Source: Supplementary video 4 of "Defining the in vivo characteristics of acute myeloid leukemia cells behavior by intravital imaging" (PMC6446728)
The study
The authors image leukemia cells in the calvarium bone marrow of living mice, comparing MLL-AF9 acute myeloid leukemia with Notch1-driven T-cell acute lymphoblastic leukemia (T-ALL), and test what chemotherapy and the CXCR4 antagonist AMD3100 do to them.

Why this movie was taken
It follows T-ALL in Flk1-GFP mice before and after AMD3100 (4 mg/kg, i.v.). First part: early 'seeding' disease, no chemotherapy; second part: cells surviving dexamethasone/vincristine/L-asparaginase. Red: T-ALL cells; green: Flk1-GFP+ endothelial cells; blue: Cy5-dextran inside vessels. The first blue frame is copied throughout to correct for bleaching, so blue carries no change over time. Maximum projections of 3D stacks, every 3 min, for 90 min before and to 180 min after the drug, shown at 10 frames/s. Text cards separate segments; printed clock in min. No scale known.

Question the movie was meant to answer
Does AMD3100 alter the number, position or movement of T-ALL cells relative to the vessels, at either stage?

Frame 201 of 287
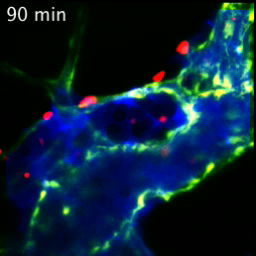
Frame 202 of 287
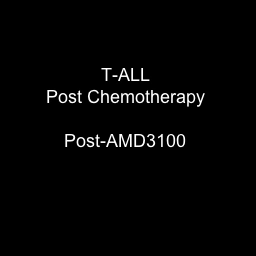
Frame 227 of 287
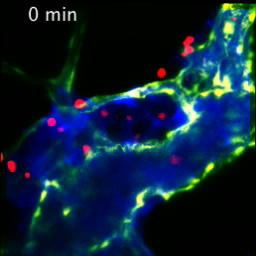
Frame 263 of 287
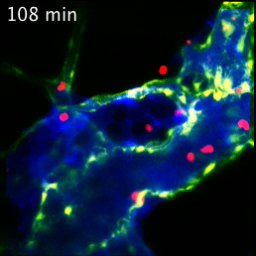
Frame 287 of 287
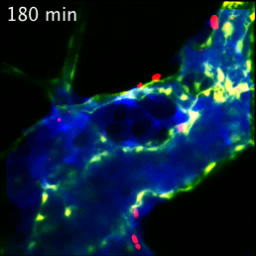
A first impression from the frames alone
Flk1-GFP+ endothelium appears to remodel over 3 h after AMD3100 in the post-chemotherapy marrow. Seen: before the drug (frames 171-201) this knot is a thick, stable wedge. Afterwards it thins (about 254-263), separates into strands and becomes a star-shaped body by 278-287. Nearby bright cells show fine spiky processes from about 237, and the small ring above darkens and flattens. More distant walls keep their outline, so whole-field drift is not a sufficient explanation. This corrects the earlier summary, which treated the endothelium as static. Established: cytotoxic therapy damages sinusoids, which then regenerate, and CXCR4 is expressed on endothelium. Inference: protrusion, contraction or repair of sinusoidal endothelium, possibly affected by the drug. A local focus or tilt change, or natural late remodelling, could look the same.

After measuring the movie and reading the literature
Marrow vessel lining changes shape after chemotherapy
At one of 12 imaged marrow sites, a bright knot of blood-vessel lining forked into strands over about three hours after AMD3100, but the area was already moving before the drug, and a shift in depth or tissue position could explain much of it.

The tests that would settle this, single slices against a bone reference and a vehicle-treated mouse, cannot be run on these files. What can be said concerns one site out of 12.

The first reader saw a knot of vessel lining thin, split and become star-shaped after AMD3100. The split is visible: a thick wedge forks at about frames 252-258, leaving a gap, a new bright body and a star-shaped remnant. Bright cells beside it spread from about 250 to 525 px and fray at their edges. Over 75 min, with small shifts allowed and leukemia cells masked, knot change rises from about 0.09 to at most 0.24, while the bottom-right wall and bottom arm stay at 0.03-0.05.

Several results count against a purely cellular reading. The knot was already moving before the drug. Over 15 min its change is the same before and after, 0.023 and 0.025. The lower-left region slid steadily from before injection. A step at about 232-239 is shared across the field, and smaller peaks near 257-258 occur in the bright group, upper island wall and stalk as well as the knot. The knot sharpens as it forks, and the bottom-right control wall loses half its bright area, more than the knot. Losing an overlying layer from the projection would fit many of these. I put real local reshaping at about 50% and depth or deformation at about 40%.

T-ALL cells sit on or between the strands as they part, but others passed earlier without opening them. Whether they push is untested.

The fork is seen at none of the other 11 sites, one of which (video 3, post-chemotherapy) and most no-chemotherapy sites were viewed only in overview. Overall endothelial change does not rise consistently after the drug. One different event is clear: in video 1, a GFP+ cell in chemotherapy-treated AML marrow shrinks from 219 to 87 px between frames 261 and 281 and lies in pieces by 284. It resembles cell death, and its endothelial identity rests on the reporter. In video 5 a spiky patch exists before and after the drug, so spikes do not mark a response.

The source paper, the only paper opened, shows this site in Fig 2e but measures leukemia cells only. All four figures were viewed. Vessel damage and remodelling in leukemia or after chemotherapy are known from unopened abstracts. What is left is a single-site shape change whose depth, cause and link to AMD3100 are untested.

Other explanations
(a) Depth, tilt or tissue deformation changing which layers enter the projection: about 40% as the main cause. For: items listed against the best explanation. Against: progressive, asymmetric fork with quiet left and lower island walls at that time. (b) T-ALL cells pushing strands apart: about 15% as a contributor. For: red cells on the upper strand at 246-256 and between or behind strands at 264-275. Against: red cells near the knot at 180-190 opened nothing; one case, depth unknown, not tested. (c) Codec, saturation or splice artefact: under 5% as the main cause; square marks lie at red cells and frame 270 is soft, neither gives a lasting change. (d) Bleaching: cannot make the neighbour gain bright area, but may contribute to area loss in knot and control wall. (e) Endothelial death: no clear fragmentation here; one condensing, fragmenting GFP+ cell in video 1. (f) Phototoxicity over more than 4 h: not excluded, no control.

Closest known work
Nearest paper opened: PMC6446728 (source): same movie and site, leukemia cells measured; left as new is only the projected endothelial shape change at 1 of 12 sites. No other paper was opened; the rest are abstract openings from 4 searches, so they are leads. PMC5766835 (not opened): intravital imaging, AML progression remodels marrow vessels and gradually degrades endosteal endothelium; differs in disease and in no 3-h drug response stated. PMC5598545 (not opened): leaky, abnormal marrow vessels in AML xenografts, with induction chemotherapy failing to restore normal vasculature. PMC8635308 (not opened): chemotherapy and radiation damage the marrow vascular niche, endothelial apoptosis via NRP1; a known damage and regeneration process, not live shape change over hours. PMC6211653 (not opened): megakaryocytes enter sinusoids as large protrusions; a different cell. Absence from print is not established.

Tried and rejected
Tests needed but not possible: slices with bone reference, vehicle, membrane reporter; no tool calls were left for any further test or for opening another paper. Whole-field drift: rejected as sufficient (under 1 px centrally), but non-uniform deformation was found. General drug or chemotherapy effect: not supported. Median tile change at post-chemotherapy sites, before then after: this movie 0.062 then 0.082/0.059; video 1 0.111 then 0.115/0.094; video 2 0.110 then 0.087/0.086; video 3 0.079 then 0.089/0.046; video 5 0.071 then 0.058/0.042; video 6 0.109 before, post segment not measured because of drawn labels. At no-chemotherapy sites: 0.055 then 0.058/0.079; 0.082 then 0.064/0.067; 0.092 then 0.089/0.062; 0.120 then 0.097/0.121; 0.063 then 0.097/0.075. This site is not unusual in overall change, and tiles elsewhere score as high or higher, some from leukemia cells or borders. Detector check: the tile score includes the video 1 site among high tiles, but not as the highest, so it is not specific for cell collapse. The 84-min comparison found almost no knot difference; masked sliding windows did, so the result depends on window choice.

